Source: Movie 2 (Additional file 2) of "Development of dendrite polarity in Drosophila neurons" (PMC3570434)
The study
The authors film microtubule growth in the dendrites of dendritic arborization (sensory) neurons in living Drosophila embryos and larvae, at successive stages of dendrite development, to ask how microtubules are oriented.

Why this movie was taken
It is the example for an early stage, late stage 1/stage 2 (stage 1: linear dendrites from the cell body; stage 2: branches begin to initiate). A living, dechorionated embryo under halocarbon oil was filmed by confocal microscope (60x objective). The neurons express EB1-GFP (grey), which marks the tips of growing, not shrinking, microtubules; these appear as moving bright spots (comets), and their direction of travel is used to read microtubule polarity. The driver is not stated for this movie (1407-Gal4 was used for stage 1, elav-Gal4 for stage 2 onwards). Single panel. "CB" marks cell bodies, at bottom left; dendrites extend from them. Stars added by the authors mark example comets. Printed clock 0 to 398 s, 200 frames, about 2 s apart. No scale bar.

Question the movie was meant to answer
In which direction, relative to the cell body, do EB1-GFP comets move in dendrites at this stage?

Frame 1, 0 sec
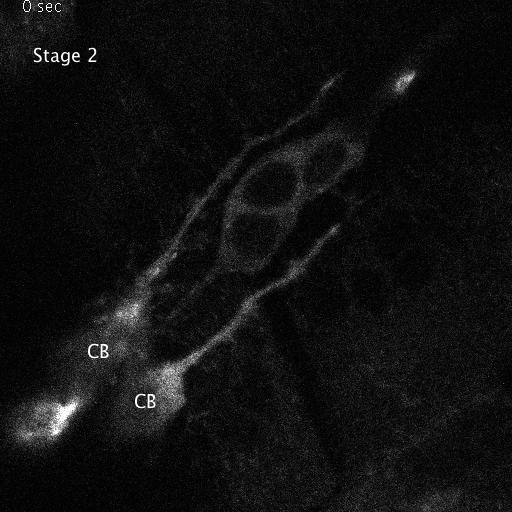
Two sensory neurons of a living fly embryo have each sent an unbranched primary dendrite out from the cell body, and the microtubules inside are what the movie will read. Microtubules are polar: plus ends grow and shrink fast, and EB1 gathers only on growing ends, so each EB1-GFP comet should report one plus end extending and the way it points. Comets leaving the cell body mean plus-end-out microtubules; comets approaching it mean minus-end-out. Polarity matters because dynein walks toward minus ends and most kinesins toward plus ends, so it sets which cargoes reach the dendrite. In mature fly dendrites, other work finds mostly minus-end-out microtubules; the question is whether that holds this early.

Both dendrites are now long, slender and nearly straight with no clear side branches, which fits late stage 1 going into stage 2. EB1-GFP fills the cell bodies and shafts diffusely, as expected for a largely soluble pool, and is denser where each dendrite leaves its cell body. Brighter patches along the shafts may be comets or simply thicker dendrite; one frame gives no direction. Between the dendrites, neighbouring cells of uncertain identity show dark rounded centres, probably nuclei that exclude EB1-GFP.

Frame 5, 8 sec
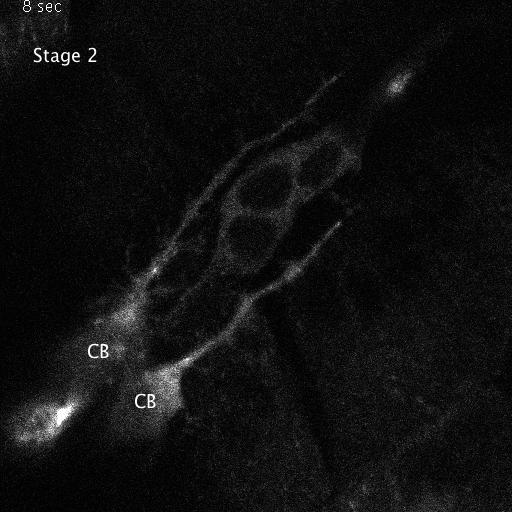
Microtubule growth is probably now visible at the base of both dendrites, where compact EB1-GFP spots stand out from the soluble pool by 6 s. In the lower-lying neuron (the one with the sharper cell body), the spot sits just where the dendrite leaves the cell body and by 8 s lies slightly farther along the shaft. If it is one comet, a plus end is growing into the dendrite, so that microtubule is plus-end-out. The step spans only two frames and is small enough for tissue movement to contribute, so this is a first hint.

The other neuron's spot, in the proximal shaft, barely shifts beyond the drift of its surroundings, so its direction stays unread. It could be a slow or paused plus end, or a local accumulation of EB1.

Neither dendrite clearly lengthens or branches. Microtubule tips can turn over within seconds, whereas visible dendrite growth generally takes minutes.

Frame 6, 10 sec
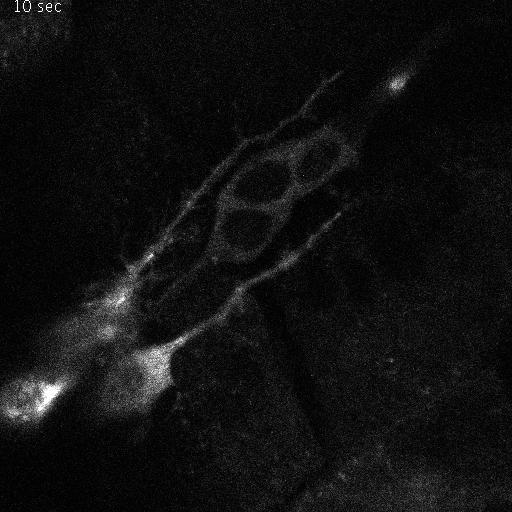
The embryo itself moved in this interval, and that motion outweighs any microtubule growth. Both cell bodies and the bright structure beside them shift together, while the distal dendrites move much less, so the tissue is being displaced unevenly, perhaps by muscle contraction. Comets therefore have to be judged against their own neuron.

Judged that way, the upper neuron's proximal spot keeps nearly the same distance from its cell body, so it remains unread. The lower neuron's spot is less compact and lies at most slightly farther out, so the earlier plus-end-out hint is neither confirmed nor excluded.

The upper cell body gains bright patches and the lower one shows a dimmer interior, probably its nucleus. A slight focus change could explain both. The upper dendrite also shows faint fine side processes, near its base and about midway, which could be filopodia or early branches. The base one was already dimly visible at 8 s, so "unbranched" was too strong.

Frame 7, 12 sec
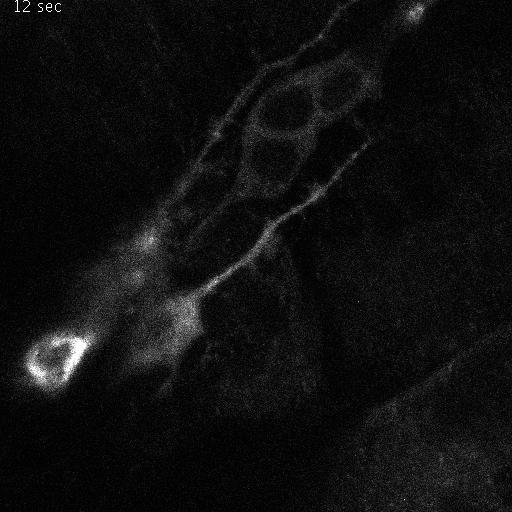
The embryo lurches again, more strongly. Neurons, neighbouring cells and the bright structure beyond them are carried the same way, with distal tissue moving slightly farther. Embryonic muscle contraction is a likely cause. Both dendrites travel with their surroundings without clear growth or branching.

The shift also changes which depth of the tissue is in focus. The bright structure beside the neurons now resolves as a ring around a dim centre, so it is probably a cell whose cytoplasm holds abundant EB1-GFP around an EB1-poor nucleus. The lower neuron reveals a faint process opposite its dendrite, perhaps its axon, whose microtubules should be scored separately.

Relative to its cell body, that neuron's proximal EB1-GFP spot lies slightly farther along the dendrite. If it is the same comet, this modestly supports plus-end-out growth, though tissue deformation could produce so small a step. The upper dendrite's proximal spot is lost as its base blurs, so its disappearance does not show that microtubule growth stopped.

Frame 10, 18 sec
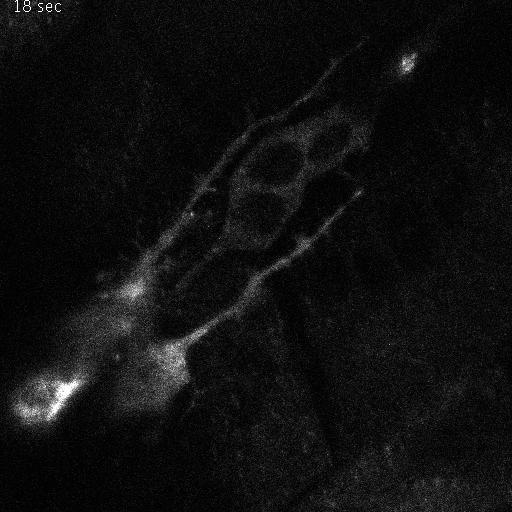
The lower neuron keeps growing a microtubule out into its dendrite while the embryo swings back around it. Body-wall muscle probably relaxes or contracts elsewhere, carrying both neurons and their neighbours together. Most of that displacement falls between 12 and 14 s and then slows, and it is far faster than dendrite growth.

Measured from its own cell body, the lower neuron's proximal EB1-GFP comet lies a little farther out at 14, 16 and 18 s. This continues the outward run seen since it stood at the dendrite base at 6 s. The steps are small, but they are in the same direction through two opposite tissue swings, so passive motion is now a poor explanation and this microtubule is probably plus-end-out. The comet is sharpest at 14 s and less compact afterwards.

The bright EB1-rich patch where the upper dendrite leaves its cell body returns in place, so its loss was optical, and its persistence suggests a local pool or thickening. The smaller spot farther along that shaft is too faint to follow confidently.

Fine projections flank the upper dendrite's base and a short one persists midway, consistent with filopodia or nascent branches. The lower neuron's possible axon fades, probably as focus shifts.

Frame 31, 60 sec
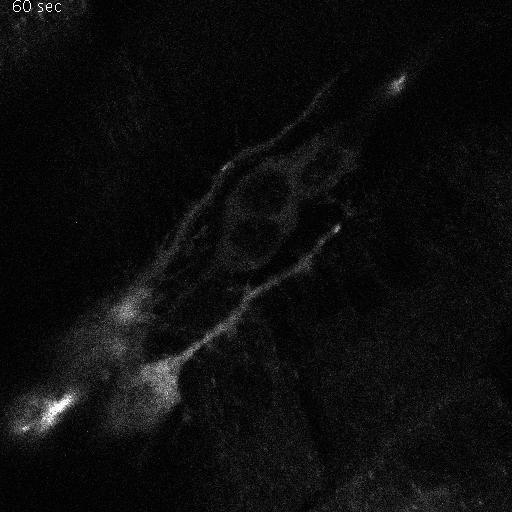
The upper dendrite grows a microtubule toward its cell body. An EB1-GFP comet near the dendrite's thin end at about 16 s moves steadily inward, reaching the distal half of the shaft by 32 s and the bend by 60 s. It is faint in places but stays on one path through the whole interval, while the shaft's ends and the neighbouring nuclei do not show such a shift, so that microtubule is minus-end-out.

At the same time a spot leaves the bright base of this dendrite and moves a short way outward between about 22 and 34 s, probably a plus end growing the other way. It emerges beside the stationary EB1-rich patch, which stays in place.

In the lower dendrite, the basal comet continues outward to about 24 s and is then lost in the shaft. Another spot moves the last stretch toward the dendrite's bright end between about 28 and 46 s and then sits there until 60 s. This looks like a plus-end-out microtubule reaching the end of the visible shaft, though fainter processes extend beyond it.

The tissue drifts slowly and unevenly, so both dendrites look shorter, probably through compression or tilt more than retraction. Short projections persist along the shafts without clearly becoming branches.

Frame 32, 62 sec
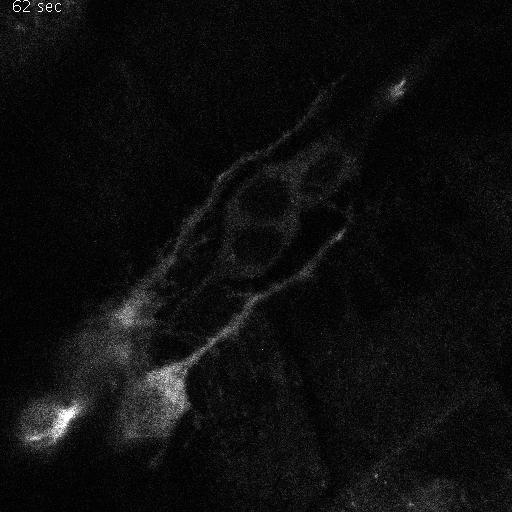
The embryo shifts again, carrying both neurons and their neighbours together within 2 s, so little of this interval can be read as microtubule growth. In the upper dendrite, the inward EB1-GFP comet at the bend becomes fainter and less compact. The bend itself lies slightly nearer the cell body, but the adjacent cells move by a similar amount, so this step adds little to the minus-end-out reading, which rests on the preceding longer run. The lower neuron's terminal spot dims while keeping its place at the dendrite end, as a plus end that has arrived and stopped might do. Loss of an EB1 cap or a change of focus could explain either fading.

The lower neuron's process opposite its dendrite reappears, strengthening the idea that it is an axon that had left focus. Fine projections show more clearly at the upper dendrite's tip, at the lower dendrite's midpoint and between the neurons. Such sudden visibility suggests existing filopodia or nascent branches entering focus rather than new outgrowth.

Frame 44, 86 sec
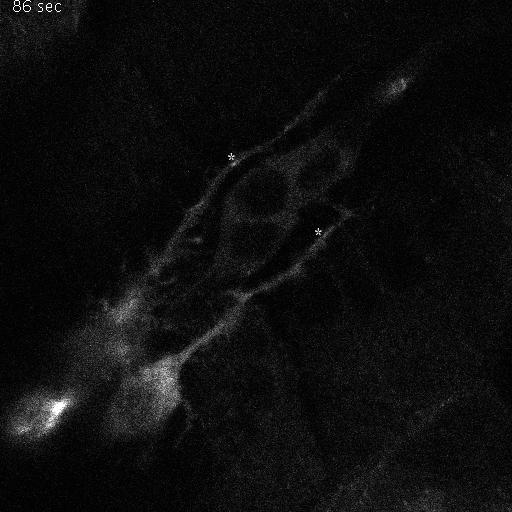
Microtubules are growing in opposite directions in these early dendrites. In the lower neuron, the EB1-GFP comet starred by the authors moves along the distal shaft away from the cell body between 78 and 86 s, so that microtubule is plus-end-out. In the upper dendrite, a comet appears distal to the bend by about 76 s, is starred from 82 s, and moves toward the cell body, indicating a minus-end-out microtubule. The cell bodies and neighbouring cells barely shift meanwhile, so tissue motion explains neither path.

A fainter, unstarred spot nearer the upper cell body starts to move outward from about 80 s, toward the incoming comet. If it holds that course, this one dendrite contains both orientations at once. The inward comet is the second seen here, after the run that ended near the bend at about 66 s.

The lower dendrite now appears continuous to a fine fork, so the earlier "terminal" spot probably lay short of its true end. This reach appeared within about 4 s of 62 s, suggesting refocusing rather than growth.

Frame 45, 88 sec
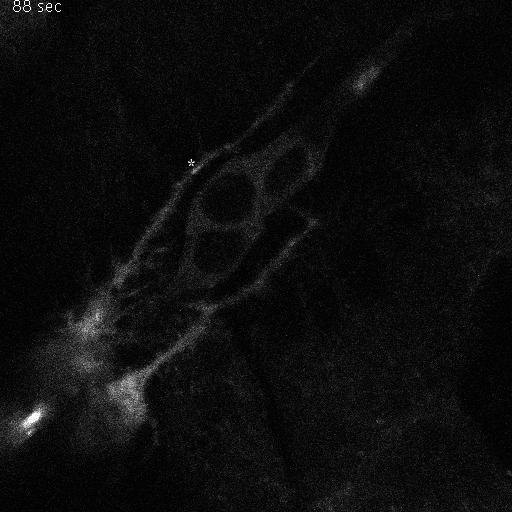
The embryo lurches again, and most of what changes in these 2 s is body movement, not microtubule growth. Both neurons, their side projections and the cells between them travel together by nearly the same amount, probably through another muscle contraction.

The upper dendrite's starred EB1-GFP comet stays visible beside the bend. It shifts slightly more toward the cell body than the adjacent cells do, so its plus end is probably still growing that way, but uneven stretching could produce so small a difference. Its minus-end-out reading still rests mainly on 76 to 86 s. In the lower dendrite the comet is no longer marked or clearly followed; its microtubule may have stopped growing and lost its EB1 cap, or the tip left focus.

The lower cell body looks smaller while the neighbouring cells' dark centres sharpen, indicating a new focal depth and strengthening their identification as EB1-poor nuclei. The lower dendrite's fork and midpoint projection persist, so they are real structures, without visible outgrowth.

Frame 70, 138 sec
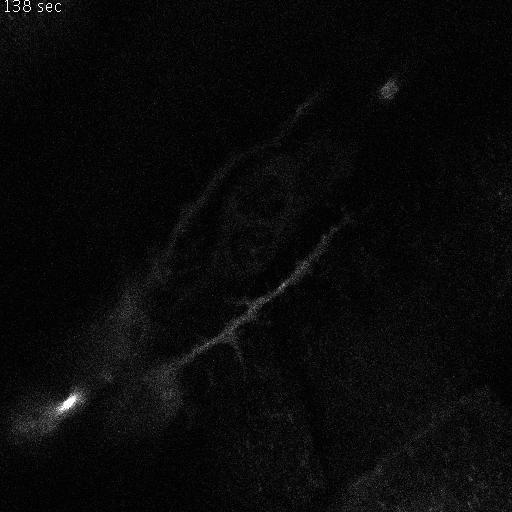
The upper dendrite's microtubule keeps growing toward its cell body, the clearest minus-end-out growth so far. The starred EB1-GFP comet passes the bend by 96 s while the cell bodies and neighbouring cells drift the opposite way, stays starred to 100 s, and runs on to near the dendrite base by about 118 s. From first sighting it covers roughly half the visible shaft in about 40 s, far more than any tissue motion.

A second spot moves outward in the same shaft until about 94–96 s, when the two meet. The crossing is strong evidence that this dendrite holds both orientations at once, because no drift or stretch moves two neighbouring points toward each other and one of them on past the other.

In the lower dendrite a spot near the shaft's midpoint also moves outward from about 98 to 112 s, probably another plus-end-out microtubule.

From about 112 s both neurons fade, almost vanish by 130 s and return by 138 s, while the bright structure near the cell bodies stays visible. The embryo probably moved out of focus and back. By 122 s, and again at 138 s, the lower dendrite shows a fine side process on its outer flank. Its return supports a real filopodium or nascent branch, though refocusing hides when it formed.

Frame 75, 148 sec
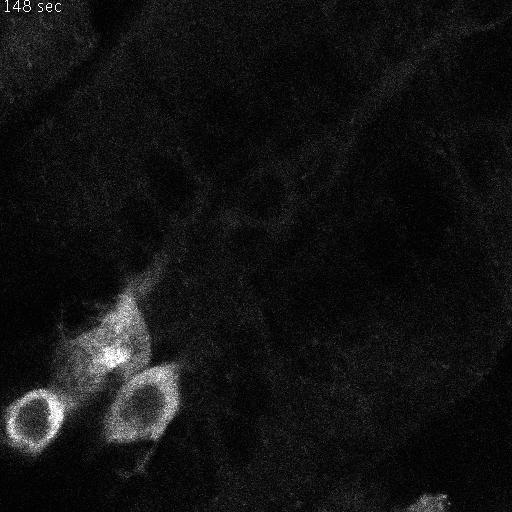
The embryo is moving through the focal plane, so over these 10 s the movie reveals how the neurons sit in depth, not microtubule growth. The lower dendrite, sharp at 138 s, fades by 146 s while its cell body becomes crisp. The upper dendrite is clearest around 142 s, then only its base remains. Outlines move little sideways, and fading that follows depth argues against retraction.

Both the lower neuron and the small round cell beside it now show EB1-GFP-rich cytoplasm around an EB1-poor nucleus. The small cell's intense rod gives way to this ring, so the rod is probably a compact process or part of that cell at another depth. The upper cell body's bright patch could be concentrated EB1-GFP or an overlapping cell.

The lower neuron's process opposite its dendrite returns with the cell body, supporting an axon. Fine projections crowd the upper dendrite's base around 142–144 s. Brief spots near there at 140–142 s cannot be assigned a direction.

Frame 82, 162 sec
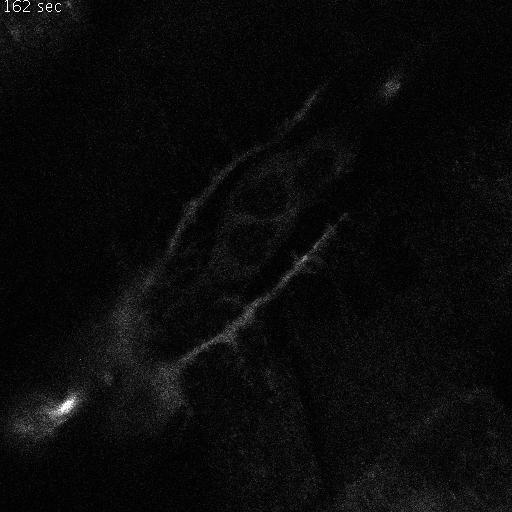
The embryo carries the neurons back through the focal plane, so their dendrites return faster than any dendrite could grow. Until about 152 s the cell bodies stay in focus. From 156 to 162 s they fade while the upper dendrite and then the lower one sharpen, reversing the earlier change and confirming that the dendrites had not retracted. Microtubule direction remains unreadable: a spot near the upper dendrite's base at 158 s cannot be followed as a comet.

The small round cell's ring shrinks to an intense rod at its edge facing the neurons, strengthening the view that the rod belongs to this cell, possibly the start of its own process. The upper cell body shows two dim, nucleus-like areas beside its bright patch, so it is probably two overlapping cells rather than one.

Side projections reappear on the lower dendrite's outer flank and farther out, supporting persistent filopodia or nascent branches. The distal bright spot lies off both dendrites and should not be scored as their plus end.

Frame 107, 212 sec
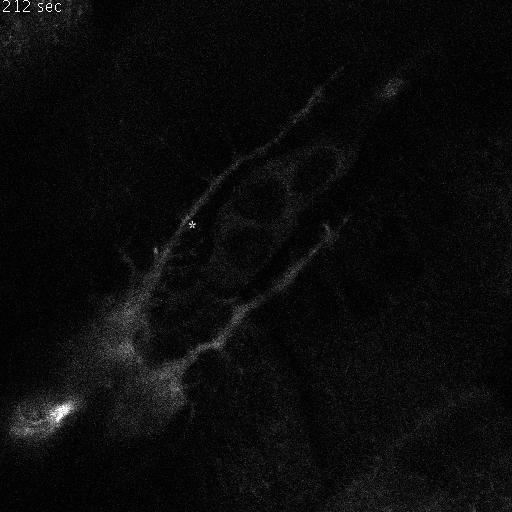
Both neurons settle into the focal plane for most of this interval, so microtubule growth can be read again. In the lower dendrite a bright EB1-GFP spot moves inward along the distal shaft until about 186 s, then a compact spot starts outward from nearly the same place and is still advancing toward the terminal fork at 212 s. Two microtubules of opposite orientation would do this; since the shaft is bending meanwhile, one swelling pushed back and forth is possible, though the fork and nuclei scarcely move. In the upper dendrite the comet that the authors star at 212 s is already moving slowly outward from about 204 s, so that microtubule is plus-end-out.

The lower dendrite bends where the outer-flank side process leaves it. A slight angle at 162–180 s sharpens by about 190 s and remains at 212 s. The cell body and neighbouring nuclei scarcely move, so whole-tissue drift is unlikely. Tension from the side process or local compression may bend the shaft, though tilt could contribute.

A fine process beside the upper dendrite's base persists from about 178 s, and a short, bright one stands nearby at 212 s. The lower terminal fork is more distinct by 204–212 s. These fit exploratory filopodia or branch initiation, but neither main dendrite clearly lengthens.

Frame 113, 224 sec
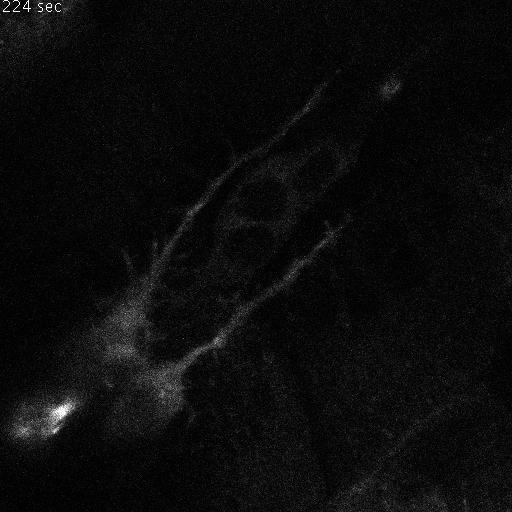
The upper dendrite continues to grow a microtubule away from its cell body. The starred EB1-GFP comet advances distally from 212 to 216 s, extending a run that began near 204 s, then gains little by 218 s and lies only slightly farther out at 224 s. Neighbouring nuclei stay nearly still, so tissue motion is unlikely to explain it. That microtubule is plus-end-out and its growth probably slows or pauses. With the comets that ran toward the cell body earlier, this one dendrite clearly carries plus ends both ways, so its array is mixed.

The lower dendrite does the same. A faint, unstarred comet moves from mid-shaft toward the cell body over this interval, while the outward spot in the distal shaft nears the terminal fork. Its array is therefore probably mixed as well.

The lower dendrite's kink relaxes, its proximal shaft running straighter by 224 s. This reversibility favours a passing tension or compression, or tilt, over lasting remodelling. The two fine processes near the upper dendrite's base persist, as does the lower dendrite's terminal fork, without clear extension of either main dendrite.

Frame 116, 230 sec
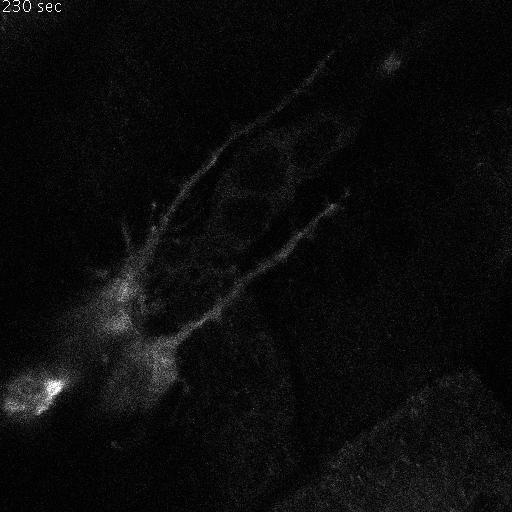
The embryo lurches again, hiding microtubule growth while exposing deeper parts of the neurons. By 226 s the cell bodies have been thrown sideways while distal tissue lags; it catches up by 228 s, and by 230 s everything has partly swung back, as a brief muscle twitch might do. The dendrites' momentary flattening is therefore passive deformation, perhaps exaggerated because the confocal scans lines successively.

At 226 s the lower neuron shows an EB1-poor nucleus and a fine process opposite its dendrite, ending in a brighter spot. The process dims again by 230 s. Its repeated return with this focal depth supports an axon, although its full course is unseen.

The upper dendrite has a brighter stretch farther from the cell body than the spot at 224 s. A plus end may still be growing outward, but the jolt prevents linking the two. The fine basal processes survive the twitch, and neither main dendrite clearly extends.

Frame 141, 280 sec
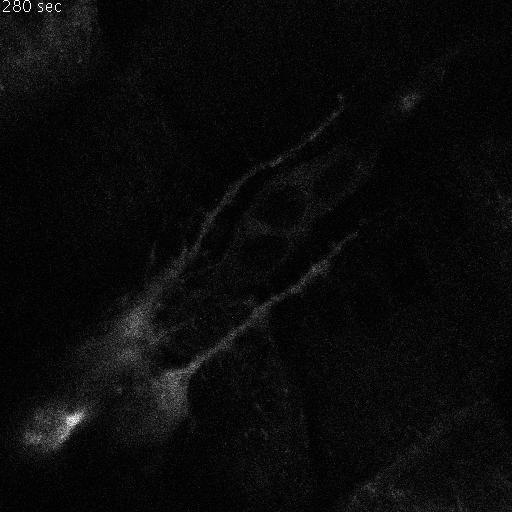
The lower dendrite grows microtubules toward its cell body as the tissue settles from the twitch. The faint inward EB1-GFP comet seen before the twitch reaches the proximal shaft by about 240 s. A second, weaker series of spots then approaches the dendrite base by about 266 s, probably another minus-end-out microtubule. The spot at this dendrite's base at 272 s may be that tip arriving or a local pool.

By 238 s the upper dendrite, smoothly curved at 230 s, takes on an S-shape alongside the neighbouring cells. It keeps this bend while those cells hold nearly still until about 272 s, so compression along its length or contact with them may be flexing it. A spot near its base at 256 s may have crept outward from about 246 s, but the run is too short to score. By 280 s another displacement carries both neurons and their neighbours together.

The upper dendrite's thin end reaches farther by 238–256 s, then looks shorter from 264 s, ending in a small hook at 280 s. A terminal filopodium may have extended and withdrawn, but its faintness makes a focus change equally plausible. The lower neuron's possible axon stays visible from 246 to 272 s.

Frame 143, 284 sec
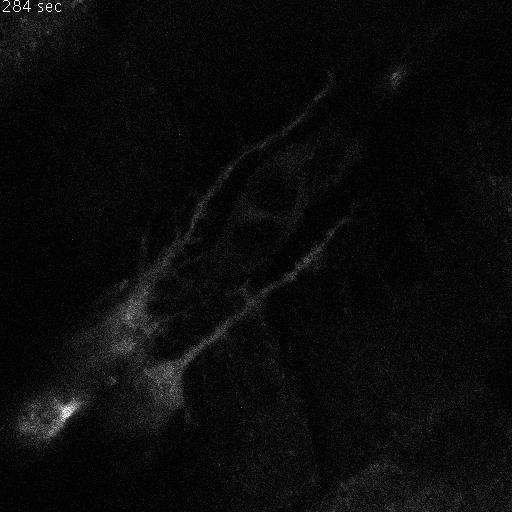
The embryo keeps moving over these 4 s, stretching and swinging the neurons with the tissue around them. The displacement that began by 280 s continues through 284 s. Distal structures, including the upper dendrite's tip and the bright spot off both dendrites, travel roughly twice as far as the cell bodies. The upper dendrite's slight lengthening and straighter line are therefore probably passive, as muscle contraction could produce, and not outgrowth. Its terminal hook is carried along intact, so it is a real part of the dendrite tip.

No EB1-GFP comet can be followed. The lower dendrite's brighter distal stretch moves about as far as nearby tissue, which fits a local thickening better than a growing plus end.

The lower neuron's process opposite its dendrite reappears by 282 s, and the fine projections at the upper dendrite's base and the lower dendrite's midpoint sharpen. Such rapid recovery points to refocusing on existing structures, again consistent with an axon and with filopodia or nascent branches.

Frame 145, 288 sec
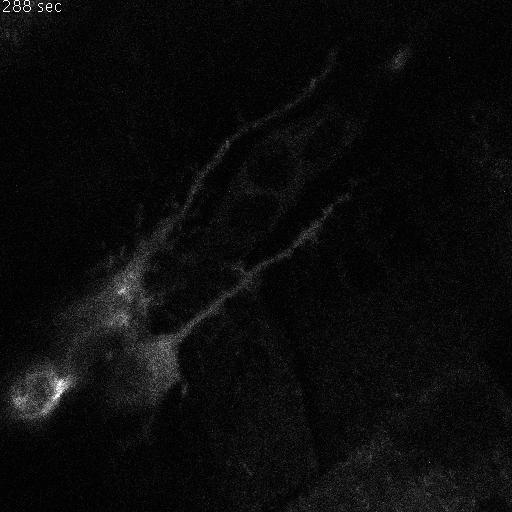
The embryo twitches sharply again, and the neurons are squeezed and released with it. By 286 s the cell bodies have been thrown about twice as far as the dendrite tips, and both dendrites briefly look shorter and flatter. By 288 s most of that deformation has reversed, so this is passive bending, probably driven by muscle contraction, rather than retraction and regrowth.

The twitch brings a deeper part of the lower neuron into view. Two processes, a short side one and a longer one ending in a hook, now appear opposite its dendrite, and traces of both remain at 288 s. Earlier notes treated these as a single possible axon; the longer one is now the better candidate, though its course is unseen.

Two EB1-GFP accumulations at the upper dendrite's base and cell body keep nearly the same spacing, favouring stationary pools over growing plus ends. A small spot appears at the upper dendrite's bend at 288 s, but one frame gives no microtubule direction.

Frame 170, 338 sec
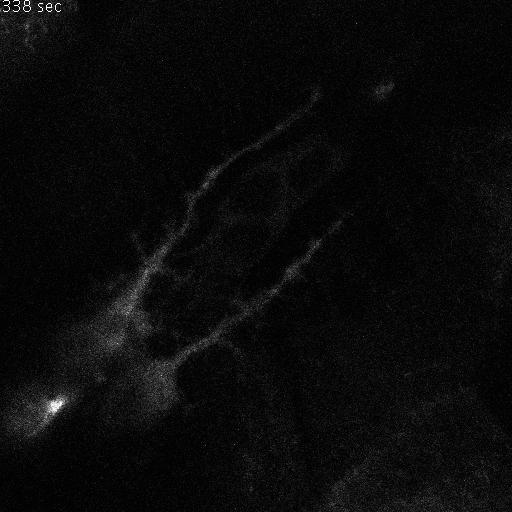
The upper dendrite grows microtubules in both directions as the embryo settles after the twitch. EB1-GFP comets move inward from the distal half. One starts close to the dendrite tip at about 290 s, and their tracks run together beyond the bend near 314–318 s. A bright comet then moves past the bend and well into the inner shaft by 338 s. Others could be hidden in the overlap, but the motion is steady while the distal bright spot off the dendrites barely moves, so these microtubules are minus-end-out.

A fainter spot inside the bend creeps outward from about 300 s. By 320–338 s an outward comet is running along the distal shaft toward the tip, directly opposite to the inward one. Plus ends thus pass each other in one slender dendrite, which fixed thickenings or stretching could not produce.

The lower dendrite, nearly straight until 312 s, bends slightly from about 330 s, mainly in mid-shaft rather than where the outer-flank process leaves, so this does not clearly repeat the earlier kink. Fine processes flanking the upper dendrite's base are clearer by 322–338 s, fitting persistent filopodia or nascent branches. The small cell's ring gives way to its rod by 296 s, indicating a focal change, and neither main dendrite clearly lengthens.

